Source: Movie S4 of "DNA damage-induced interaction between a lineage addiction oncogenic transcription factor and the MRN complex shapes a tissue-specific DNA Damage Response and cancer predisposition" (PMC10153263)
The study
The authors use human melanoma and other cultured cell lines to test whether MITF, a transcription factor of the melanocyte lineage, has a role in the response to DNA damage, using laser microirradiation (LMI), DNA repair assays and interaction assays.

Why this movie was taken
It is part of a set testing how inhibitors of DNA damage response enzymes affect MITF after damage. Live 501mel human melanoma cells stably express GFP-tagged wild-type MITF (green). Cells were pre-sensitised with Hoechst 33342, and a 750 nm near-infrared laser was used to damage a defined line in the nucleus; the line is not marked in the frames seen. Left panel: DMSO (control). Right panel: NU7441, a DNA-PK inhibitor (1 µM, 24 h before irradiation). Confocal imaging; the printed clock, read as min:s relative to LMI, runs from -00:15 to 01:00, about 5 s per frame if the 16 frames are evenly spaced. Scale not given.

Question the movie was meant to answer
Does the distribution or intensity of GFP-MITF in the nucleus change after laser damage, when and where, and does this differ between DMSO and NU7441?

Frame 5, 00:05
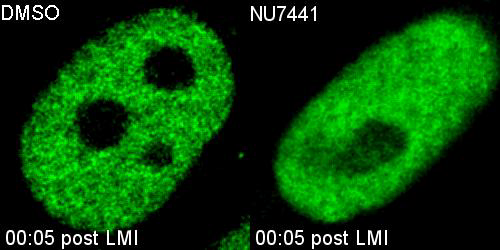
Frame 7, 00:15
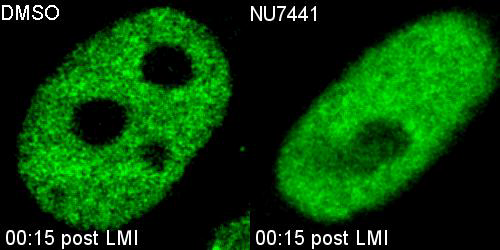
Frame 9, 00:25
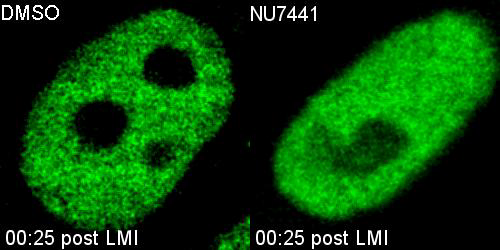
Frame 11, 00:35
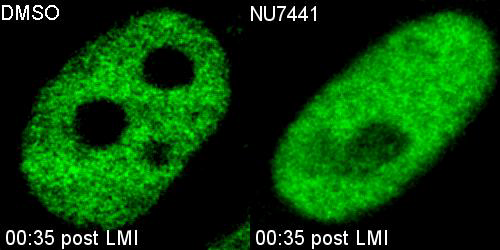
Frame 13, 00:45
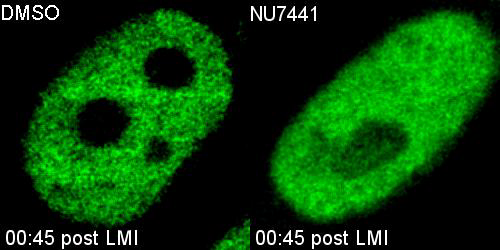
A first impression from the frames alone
MITF gathers weakly but steadily on two presumed damage tracks in the control, and on none with DNA-PK inhibited. Seen: both DMSO bands are absent at 00:00, measurable by 00:15, near full contrast by about 00:30 and still about 25% above the rest of the nucleoplasm at 01:00. The NU7441 nucleus never forms a straight band, although its smooth texture should reveal one of the same strength. Known: NU7441 blocks DNA-PKcs kinase activity, and MITF has been co-purified with Ku and DNA-PKcs. Inference: a sequence-specific transcription factor may be retained at breaks through DNA-PK signalling. Alternatives are weaker damage in the treated nucleus, a difference between these two cells, or green photoproducts of Hoechst. A photoproduct should appear at once rather than rise over 30 s, so it fits poorly.

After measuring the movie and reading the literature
MITF marks laser tracks, not with DNA-PK inhibitor
In one control melanoma nucleus the protein MITF becomes about a fifth brighter along two laser-damaged lines than in the rest of the nucleus, while no such line forms in the one nucleus given a DNA-PK inhibitor, a difference the authors already report and plot.

What the movie cannot test comes first. There is one cell per arm, no recorded track and no damage marker, so equal damage in the NU7441 nucleus is unproven; a second DNA-PK inhibitor, GFP-only and Hoechst-only controls are absent from the material examined.

What is seen is clear. In the DMSO nucleus GFP-MITF becomes enriched on two straight horizontal lines, absent at 00:00. Relative to neighbouring nucleoplasm they reach about 1.25-1.30 near 00:30 and 1.17-1.25 at 01:00. The same pair of bands placed elsewhere scores at most 1.02. The NU7441 nucleus has no such line: its best horizontal band is 1.023 against 1.016 before the laser, in a nucleus where synthetic 10% bands are located 10 times in 10. A fainter or oblique line could be missed.

Across 13 distinct nuclei given one identical test, a band exceeded the pre-laser level in 9 of 9 without DNA-PK or PARP inhibitor, 2 of them marginally, and in 0 of 2 with NU7441. This pools wild type and mutants; for wild type in the 5-second movies it is 4 of 4 against 0 of 1. Movies S4, S5 and S6 share one control recording. Olaparib wild type kept a weak band, and the Olaparib S325E nucleus is too noisy to judge.

Several measurements trim the first reader's wording. The upper band is already 1.14 at 00:05, the lower band's absolute gain fades by 01:00, and about half the contrast comes from dimming elsewhere. So 'gathers steadily' is too strong; 'becomes relatively enriched' is right.

The likeliest cause is that NU7441 stops MITF enrichment at damage, probably through DNA-PK. Mean curves in the paper agree. But NU7441 also reduces the phosphomimetic S325E, whose plotted curve still rises late with overlapping errors, so the route is not S325 alone; and PARP inhibition is reported to block recruitment too.

The paper states this finding, citing this movie, plots it in Fig. 4C, and separates stripe from nucleus in S3F, attributing apparent accumulation mainly to stability. Small mismatches remain: a possible two-fold clock error, and a NU7441 nucleus that does not dim as the mean does. Other DNA-binding regulators behave in related ways, such as NR4A receptors and ZNF281. The observation is real, the mechanism only partly supported, and nothing in the main claim is new.

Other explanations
1. NU7441 nucleus damaged less, or line missed it: about 15% for this cell. For: no track or marker; laser power varied 5-12% by application. Against: second NU7441 nucleus also lacks a band; paper's mean curve flat. Untested in pixels.
2. Cell-to-cell difference: about 10% for this pair. For: n = 1 per arm, and band strength varies 1.09-1.26 among nuclei without NU7441. Against: 0 of 2 with NU7441, and the paper's mean.
3. Green Hoechst photoproduct: under 5%. For: no Hoechst-only control seen; the upper DMSO band is already 1.14 at 00:05, so part of it is fast. Against: further rise to 00:30-00:40, no band in NU7441 nuclei, and HA-MITF immunofluorescence stripes with gammaH2AX.
4. Differential loss instead of recruitment: partly true, about half the contrast. Redistribution, bleaching and degradation cannot be separated; bands also gain in absolute terms.
5. Focus or shrinkage: outline shrinks 28.4k to 24.9k px, but depth-matched pixels keep the bands. Under 5% as the cause of the bands.

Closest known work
Nearest: PMC10153263 (opened), the source: same experiment, same control cell, same conclusion with averaged curves. Nothing in the main claim is left as new.
PMC4407272 (opened): MITF copurifies with Ku70/Ku80 and PRKDC; no damage-site imaging in the passages read.
PMC6381605 (opened): NR4A transcription factors at laser damage, tested with PARP inhibitor; they bind PARylated DNA-PKcs. Same kind of link, different factor, and NR4A acts on DNA-PKcs rather than being shown to need its kinase activity.
PMC6976523 (opened): ZNF281 recruited within seconds, partly PARP-dependent, binds DNA-PKcs.
PMC12166427 (opened): TOX4 recruited to laser damage; epistatic with DNA-PKcs.
PMC4756852 (opened): NIR laser dose changes which factors assemble; supports the unequal-damage rival.
PMC5337984 (abstract only): CTCF recruited via PAR.

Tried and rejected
Hidden band in the NU7441 nucleus: none horizontal above the pre-laser level, none above texture at other angles. Focus or edge shrinkage as source of the bands: rejected by depth matching. Neighbouring nucleus as bleach control: unusable, only a moving corner. Dark rows in the S8 NU7441 nucleus as a bleached laser line: ratio maps show patches around nucleoli, more like a focus or position shift, so they do not prove irradiation. Olaparib S325E nucleus as a negative: test fails its own positive control there.

